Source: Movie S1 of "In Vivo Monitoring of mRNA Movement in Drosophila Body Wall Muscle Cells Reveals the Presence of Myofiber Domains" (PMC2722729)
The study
The authors use live confocal imaging and photobleaching in stage 16 Drosophila embryos to ask how freely reporter mRNAs move inside multinucleated muscle fibres, which do not yet contract at this stage.

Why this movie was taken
It belongs to the comparison experiments with GFP alone, which is not expected to bind structures in the fibre. GFP (green, pseudocoloured; UAS-EGFP driven in muscle by 24B-Gal4) is present in cytoplasm and nuclei. In FLIP (fluorescence loss in photobleaching), one 1 µm spot, placed outside nuclei, is bleached repeatedly: 21 cycles of ten bleach events plus two images, 185 s in total. The movie uses the first image of each cycle, so about 9 s apart; the file has more frames than cycles, so exact frame timing is unsure. A wide pinhole was used, so underlying fibres can also appear. Single panel; no clock, scale bar or labels. Which muscle is shown (12 or 8) and where the bleach spot lies are not stated.

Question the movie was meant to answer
During repeated bleaching at one spot, does GFP fluorescence change elsewhere in the muscle fibre, and if so where and when?

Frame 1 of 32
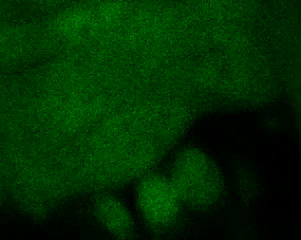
These embryonic body wall muscles are syncytia: each fibre formed by fusion of myoblasts, so many nuclei share one continuous cytoplasm inside one plasma membrane. 24B-Gal4 drives GFP in them, and the protein, about 27 kDa with no expected binding partners in the fibre, should wander by diffusion through cytosol and, being small enough to pass nuclear pores, through the nuclei. At stage 16 the fibres do not yet contract, so neither twitching nor cytoplasmic stirring by contraction should move it.

At this point GFP fills the large muscle area almost evenly, with no discrete dark hole that would mark a bleached spot. Slightly brighter patches may be nuclei or thicker cytoplasm, and the faint oblique dark bands probably mark fibre borders or underlying fibres, since the wide pinhole mixes depths. Unlabelled tissue or space leaves a dark gap beside the muscle, and beyond it lie rounded GFP-positive profiles, probably parts of other muscle cells; their identity is uncertain.

Repeated bleaching at one cytoplasmic spot will act as a sink. If GFP moves freely, the whole connected fibre should dim, while cells without cytoplasmic continuity should stay bright and serve as controls for general fading.

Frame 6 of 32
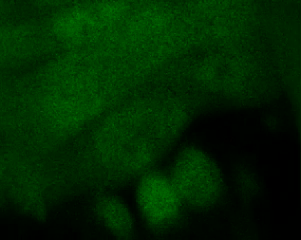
The bleached muscle fibre is losing GFP far beyond any 1 µm spot, and the loss starts at one end. Between the first two distinct images the fibre dims no more than its surroundings. At the next one, about 18 s after the first, the end beside the smallest rounded profile has lost roughly a quarter of its GFP while the far end has lost about 5%. By about 26 s the cytoplasm is down by about a third at that near end and a fifth at the far end. The sink therefore probably lies in the near part of the fibre, and unbleached GFP diffuses toward it along the shared cytoplasm, which would refill the spot and leave no sharp hole.

The two large rounded profiles across the gap and the upper muscle area hold their signal, so general fading is not the main cause. The smallest profile has dimmed by about a tenth, in step with the fibre end next to it; stray bleaching or lost light from the fibre could explain this.

Rounded regions beside the gap and toward the far end stand out because they have lost less GFP than nearby cytoplasm. They could be groups of nuclei, exchanging more slowly through their pores, or unbleached cells beneath.

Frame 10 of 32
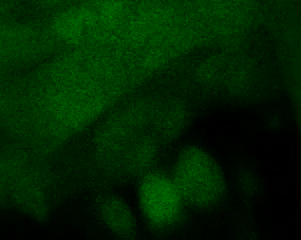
The bleached fibre keeps draining, and its membrane now shows as the limit of the loss. GFP falls further along the whole oblique strip, while the muscle just above it stays bright, so the border between them has sharpened into a fairly straight line running lengthwise. A step like this fits two neighbouring fibres with separate cytoplasms: GFP mixes within one and does not visibly cross to the other. The strip shows no dark hole, but a gradient persists: cytoplasm at the end beside the smallest rounded profile is down to about half of its starting signal, the far end to about 60%. The far end trails by roughly two bleaching cycles, as expected if its GFP must diffuse the length of the fibre to a sink near the other end.

The rounded regions inside the strip are also dimming but keep more of their signal than nearby cytoplasm. Their loss weakens the idea of a wholly unbleached cell beneath. Nuclei giving up GFP through their pores, with a lag, would fit, but so would bleached cytoplasm overlying a steady signal from below. The two large rounded profiles hold nearly constant, so imaging alone is not causing this decline. The smallest one has now lost over a quarter, so it is not a clean control.

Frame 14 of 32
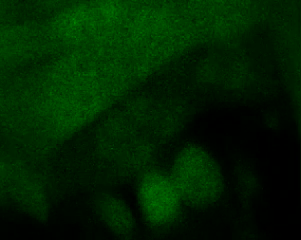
The bleached fibre has now lost about half of its GFP, and every part of it is still draining. The cytoplasm keeps about 40% of its starting signal at the end beside the smallest rounded profile and about half at the far end. The rounded regions beside the gap and toward the far end keep about 60%, so they fall with the cytoplasm but do not catch up with it. If these are nuclei, their GFP is leaving through the pores into depleted cytoplasm, delayed rather than trapped. In cultured hepatoma cells the nuclear envelope delays GFP loss during repeated cytoplasmic bleaching in just this way (PMC5780497). Light from fibres beneath could also lift these regions, and the frames do not separate the two.

In other cells, free GFP diffuses at tens of µm²/s (about 10–50 in HeLa nuclei, PMC5780497), enough to spread over 10 µm or more between images. That would explain why the loss is broad, with no hole and only a shallow gradient along the fibre.

The neighbouring fibre stays bright right up to the straight border, so GFP is not visibly draining across the two membranes. The two large rounded profiles remain bright, while the smallest stays dim. Repeated images mean only two cycles have passed.

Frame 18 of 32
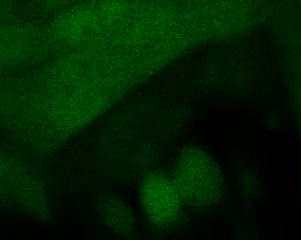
The bleached fibre has now lost about 60% of its GFP, and the whole cell stands out by its loss. The border with the bright neighbour is now sharp along its length and runs to an angular corner at the fibre's far end, where the cytoplasm has darkened to about a third of its start. GFP there has evidently reached the sink, so I see no sign of a complete barrier within the fibre, and no hint yet of where an immobile pool would set a limit.

The amount lost per cycle is smaller than at the start, as expected if each round of bleaching destroys a fraction of a shrinking mobile pool. The lagging patches, possibly groups of nuclei, keep fading with the cytoplasm but still hold about 40–45% of their signal, so they remain clearly brighter than their surroundings. Their continued decline means steady light from underlying fibres can account for only part of what remains, and it fits nuclear GFP still exchanging through pores.

The neighbouring fibre and the two large rounded profiles hold their signal, so the main loss stays within one cytoplasm and is not general photofading. The smallest profile is down to about 60%, but it is fading much more slowly than in the first cycles.

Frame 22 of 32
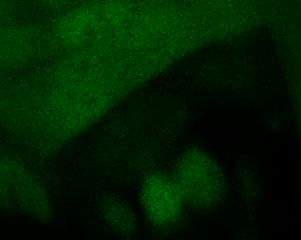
The bleached fibre is entering the slow tail of its loss: about a third of its GFP signal remains, so each bleaching round removes a smaller amount. Cytoplasm is now down to about a quarter of its start, and the far end has nearly caught up with the end beside the smallest rounded profile. The patches near the far end and beside the gap have sunk further, to about 35%, yet stay brighter than the cytoplasm around them. If they are nuclei, their GFP keeps leaving with a lag and is not obviously retained. Such a lag is plausible, since EGFP refilled bleached nuclei within about five minutes in COS-7 cells (PMC2843706), longer than this whole experiment. The haze that remains could be residual GFP or light from fibres beneath.

The neighbouring fibre remains bright up to the same border. Its slight dimming matches that of the two large rounded profiles, which suggests mild fading from imaging more than leakage. Even if gap junctions couple these muscles, such channels generally pass molecules of about 1 kDa, far smaller than GFP, so each cytoplasm would keep its own GFP pool.

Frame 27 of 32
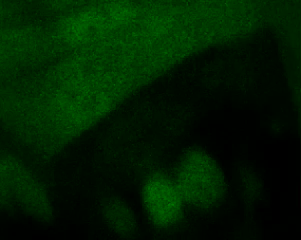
The drained fibre still loses GFP, but slowly: about a quarter of the starting signal remains, after a drop of about a sixth of the remainder over three cycles. The patches beside the gap and near the far end sink to about 30% and stay slightly brighter than the surrounding haze, at about 20%. No region of the fibre recovers or stops falling, so roughly three quarters of its GFP, including much of any in those possible nuclei, has been able to reach the sink. Newly made GFP is unlikely to add to the haze, because even a fast-folding GFP takes about six minutes to become fluorescent in other cells (PMC4844680) and the whole experiment lasts about three. A residual pool, slowly exchanging nuclei or light from underlying fibres is more probable.

The neighbouring fibre still holds its GFP right up to the same border, with no dim zone spreading inward along most of its length, as a leak might produce if diffusion inside the neighbour were slow. The neighbour and the two large rounded profiles are only marginally dimmer than before, which fits mild fading from imaging.

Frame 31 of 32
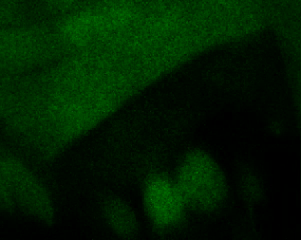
The drained fibre is approaching a floor but has not clearly reached it. It holds a little under a quarter of its starting signal and still loses about 4–5% of the remainder per cycle, mostly from the patches, while the cytoplasm has almost levelled near 20%. No part of the fibre regains GFP. The patches near the far end and beside the gap remain faintly brighter than the cytoplasm, at about 25% of their start. The remaining haze could be stray light, slowly emptying nuclei or a small residual pool. The bleaching beam passes through the whole depth of tissue, so any fibre beneath the spot may have been partly drained too.

The neighbouring fibre and the two large rounded profiles keep their GFP, and the border between the two fibres stays sharp. The smallest profile has settled near 60% of its start, far above the drained fibre. Across the movie, GFP behaves as one largely mobile pool per syncytium: a micron-sized sink drained the visible fibre from its near end to its far end within a few cycles of each other, while adjacent cytoplasm was mostly spared. Free passage through nuclei remains likely but unproven, because no nuclear marker identifies the patches.

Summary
Body wall muscle fibres are syncytia, so free GFP can diffuse through one shared cytoplasm but should not cross to a neighbour. Repeated bleaching at one spot makes a sink. The 32 frames hold 21 distinct images, matching the 21 cycles, so images are about 9 s apart; times count from the first image. At the start GFP filled the muscle area almost evenly, hiding most fibre borders. Loss in one fibre appeared at the third image, about 18 s (frame 4), strongest at the end beside the smallest rounded profile and hardly visible at the other end. By about 26 s (frame 6) it ran along the whole visible length, and by 53 s (frame 10) the border with the neighbour was clear. Rounded patches inside the fibre, possibly groups of nuclei, lagged behind the cytoplasm but also lost GFP. About half the fibre's GFP was left at 70 s (frame 14), 40% at 97 s (frame 18) and a little under a quarter at 176 s (frame 31), still falling slowly. The neighbouring fibre and the two largest rounded profiles lost only about a tenth, which fits fading from imaging. The smallest profile fell to roughly 60% of its start after allowing for that fading.

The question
Yes. GFP falls throughout the visible bleached fibre, far beyond a 1 µm spot, while the adjoining fibre keeps its signal. Loss starts at one end between about 9 and 18 s and reaches the far end a cycle or two later, outlines the fibre by frame 10, passes half by about frame 15 and slows toward the end. Spared neighbours argue against general photofading, so GFP probably moves rapidly through one connected cytoplasm, with at most a quarter of the signal left unaccounted for. The gradient suggests that the unmarked spot lies in the near part of the fibre. Without a scale bar or known spot the movie cannot give a diffusion rate, and loss from nuclei is likely but unproven.

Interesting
1. Rounded patches lag behind the cytoplasm from frame 6 and stay brighter than it to frame 31, while falling all the time. Nuclear pores may slow GFP exchange without trapping it, as in other cells bleached this way (PMC5780497). I am moderately sure; underlying fibres could mimic this. A nuclear marker, narrow pinhole and FLIP with larger GFP multimers would test it.

2. Signal beyond both visible ends of the drained fibre persists, with borders that sharpen as it empties. The profile beyond the near end fades most on the side touching the fibre, and its outer part hardly more than the controls, which fits overlap with the drained fibre better than exchange. Fibres meeting near segmental attachment sites may stay sealed from each other. I am fairly sure the compartments are separate, but unsure what they are. A membrane marker and a tendon-cell marker would identify them, and bleaching each in turn would test for exchange.

3. The smallest rounded profile, next to the end that dims first, starts dimming at the same frame and then nearly levels off, unlike the two larger ones. It could share limited cytoplasm with the fibre, perhaps as an incompletely fused myoblast. But stopping near 60% while the fibre falls below 25% argues against free exchange, and stray bleaching near the spot or lost light from the overlying fibre seems likelier. My confidence in a connection is low. Z-stacks before and after, and bleaching that profile directly, would decide.

